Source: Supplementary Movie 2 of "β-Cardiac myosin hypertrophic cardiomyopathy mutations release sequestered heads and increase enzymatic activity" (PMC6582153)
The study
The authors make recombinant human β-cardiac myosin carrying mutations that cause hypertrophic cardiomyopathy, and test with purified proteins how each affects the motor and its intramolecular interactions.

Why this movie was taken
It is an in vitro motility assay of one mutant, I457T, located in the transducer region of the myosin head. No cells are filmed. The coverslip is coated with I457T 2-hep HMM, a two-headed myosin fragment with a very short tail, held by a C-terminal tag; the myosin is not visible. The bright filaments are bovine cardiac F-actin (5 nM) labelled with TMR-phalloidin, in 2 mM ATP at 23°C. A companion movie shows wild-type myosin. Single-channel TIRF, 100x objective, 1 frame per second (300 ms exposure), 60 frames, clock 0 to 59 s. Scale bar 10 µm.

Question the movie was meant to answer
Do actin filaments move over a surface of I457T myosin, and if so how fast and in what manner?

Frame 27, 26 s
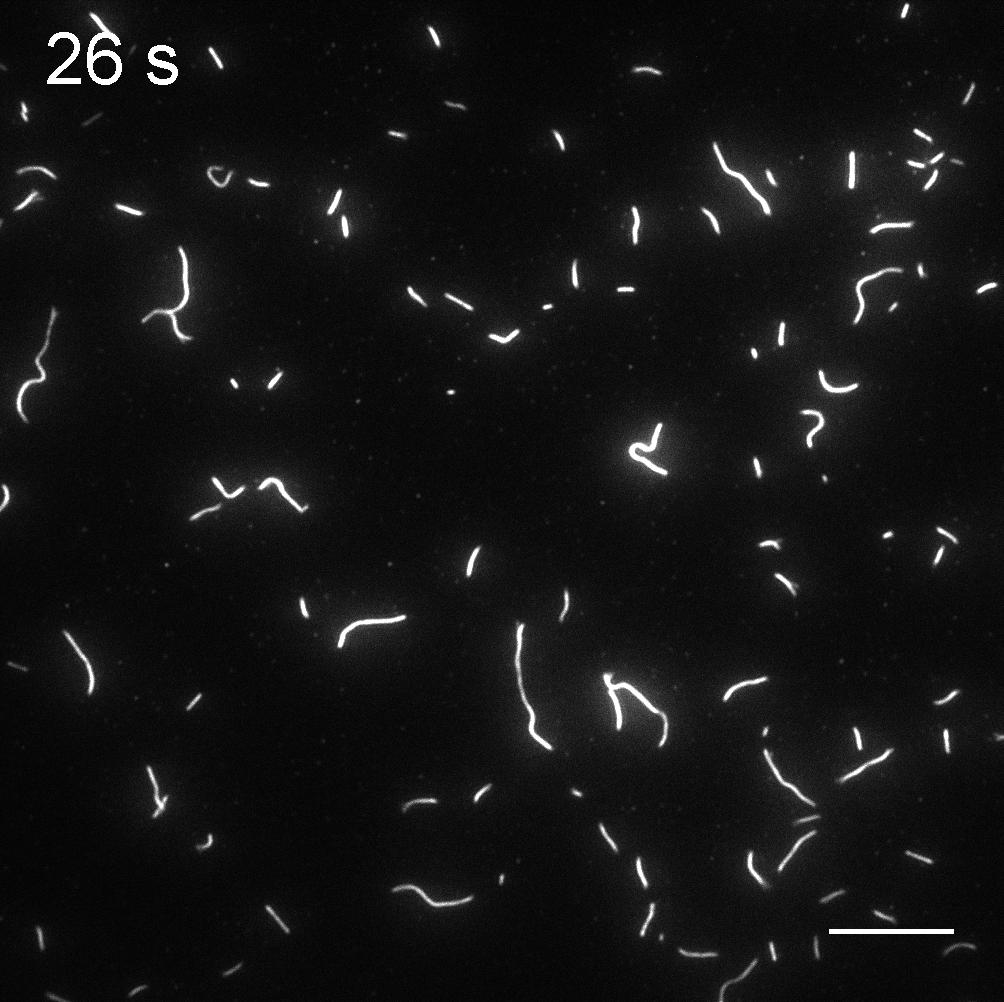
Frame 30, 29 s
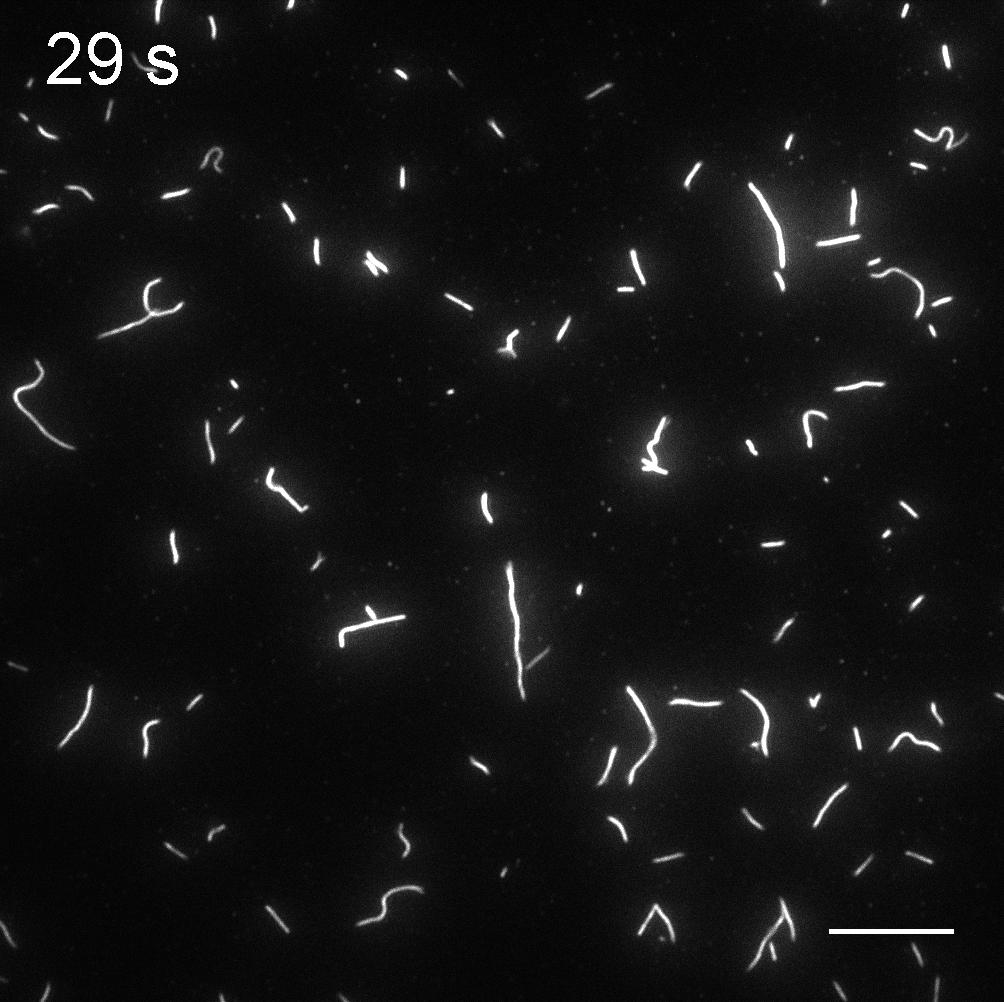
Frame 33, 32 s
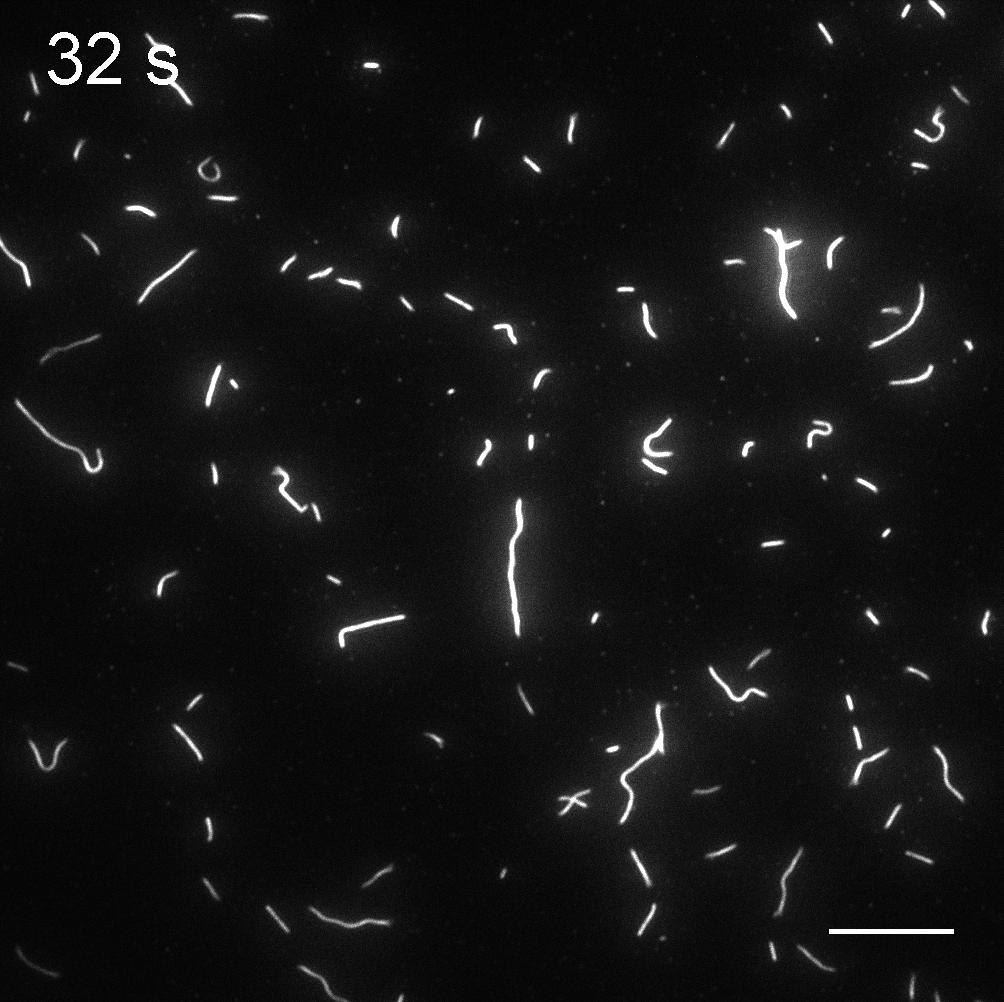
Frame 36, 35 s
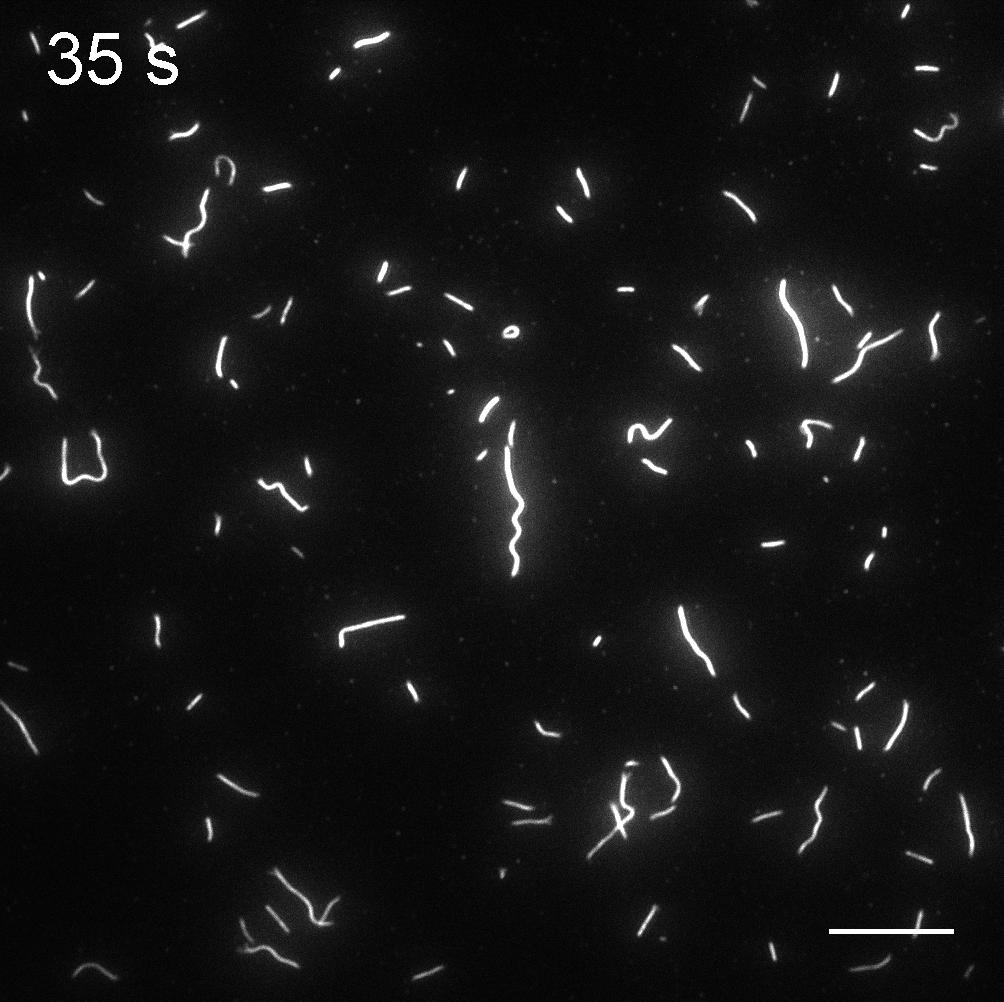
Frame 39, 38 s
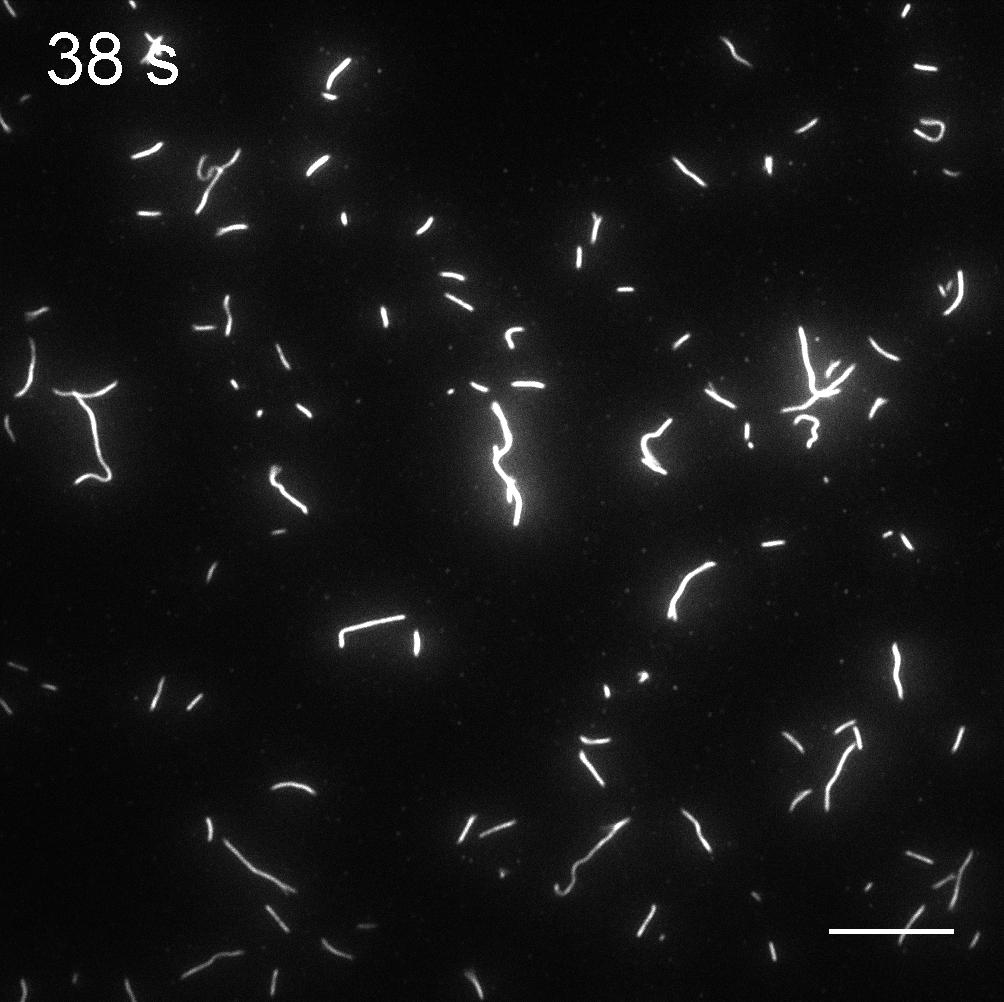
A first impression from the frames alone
Two filaments join end to end, and the later direction of movement indicates matching polarity. Seen: between 25 and 26 s the writhing ~4.8 µm filament, pinned at its left end, and an immobile ~1.7 µm filament become one ~6.3 µm line. It lies still for about 29 s. After 55 s its right end, the formerly separate piece, moves at about 1.5 µm/s toward the fixed left end and the whole coils up. Inference: the pinned end was the first filament's front, so leftward drive on the short piece is the direction expected if both share one polarity, as in head-to-tail annealing. An antiparallel overlap should have driven the short piece the other way. The long quiet period also follows: with the front held and the rear piece stuck, no free length can be pushed into a buckle.

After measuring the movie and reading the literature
Two actin filaments join end to end
On a myosin-coated surface a pinned actin filament joined end to end with a stuck shorter one and later moved as a single filament, and a second pair of filaments, both moving, joined front to back elsewhere in the same movie.

What could not be tested comes first: polarity was not marked, the contact was not imaged, and no capped-end control exists. The claim is two joins in one mutant movie, with head-to-tail order directly visible in one of them.

Event 1 is real. A 4.85 um filament glides in, catches by its leading end and writhes for about 14 s beside a motionless 1.7 um filament. Between frames 26 and 27 they become one unbranched line of 6.4-6.5 um, against a sum of 6.4-6.6 um. No bright or wide patch marks the junction, although a doubled stretch should widen by about 1.5 px despite saturation. The line stays held at both ends for about 29 s, with a bend beside the pinned front that shifts. Then the right tip lets go and travels at 1.4-1.6 um/s toward the pinned end, no slower than free filaments, and the whole coils without coming apart. In frame 26 more than half the writhing filament is invisible; that its tail had lifted away and then landed on the stuck filament is inference.

The polarity argument is weaker than stated: the long piece could drag an opposed partner the same way. Event 2 is better evidence. Between frames 36 and 37 two gliding filaments (2.25 and 1.2 um) become one of 3.1-3.6 um that glides on for six frames. The front of one met the rear of the other and the product follows the leader.

Some measurements cut the other way. Event 1 comes out 0.1-0.2 um short of the sum; its raw brightness does not add up, partly because folds trap glow and dye fades; the long piece looked wider before joining until local glow was subtracted; and event 2 dims in its last three frames.

In wild type, 0 of 13 candidates were joins. Twelve separated or never joined; in one a small piece vanished but the long filament did not lengthen. Contact alone therefore rarely joins filaments, but the search missed event 1, so no mutant effect is claimed.

Ordinary annealing is about 80% likely for event 1; a very short overlap or a sticky dead head remains possible. Annealing of purified actin is well established, as PMC9252579 states. The source paper reports velocity and ATPase only. This is known chemistry seen in a setting where my title-and-abstract searches found no individual example. Its practical point is that filaments in such assays can lengthen as well as break.

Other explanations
1. Short side-by-side overlap or a sticky dead head (about 12%). For: overlap below about 0.2 um cannot be excluded; contact not imaged. Against: no bright or wide patch; held through stall and coiling; event 2 is not tethered.
2. Opposed-polarity join overpowered by the longer piece (about 5%, event 1). For: direction is not decisive. Against: release speed 1.4-1.6 um/s is not below free filaments.
3. Long filament merely unfolded over the short one (under 3%). For: folded traces vary. Against: 4.75-4.95 um in five frames; a full overlay would double the right end, and it did not.
4. Long object was a two-filament bundle that slid apart (under 5%). For: raw width 6 against 4.5 px. Against: glow-subtracted 4.25-5 against 4.25 px; glow dropped roughly 15-25%, not two-fold.
5. One filament throughout with a hidden middle (excluded).
6. Spliced or repeated frames (no sign; frame differences smooth).
7. Event 2 is a passing overlap (about 10-15%). For: only six frames before it meets another filament; brightness fell in f40-42. Against: length stays at the sum; 13 of 13 WT touches separated, never joined, or did not lengthen.

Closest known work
Nearest opened: PMC9252579 (keyword passages) states that end-to-end annealing of actin is well established in vitro, citing Sept 1999, Andrianantoandro 2001 and Popp 2007 (crowded surface); those originals were not opened. Same reaction; what differs is that here single joins are seen on a myosin surface, one during gliding. PMC7948409 (opened by keyword, no passage on annealing or joining): myosin and gelsolin sever gliding filaments, the reverse. PMC11445438 (opened by keyword, no match). Abstracts only: PMC4995457 (fragmentation in gliding assays), PMC12056559 (simulated pinned filaments), PMC4999061 (microtubule annealing). Eight title-and-abstract searches found no report of individual actin joins on gliding myosin; left as new is only this setting.

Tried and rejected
Automatic two-to-one merge search: 1 persistent candidate in the main movie (event 2) and 13 in WT. On inspection 12 WT candidates separated or never truly joined. The 13th, at (235,602), had a 0.5 um piece vanish at the front of a long filament, but length stayed about 6.05 um, so it is not counted. The search missed event 1 because frame 26 is fragmented. Raw width suggesting a doubled long piece did not survive local glow subtraction. Tip jitter of the short piece (sd 0.36 and 0.31 px) gives no polarity.

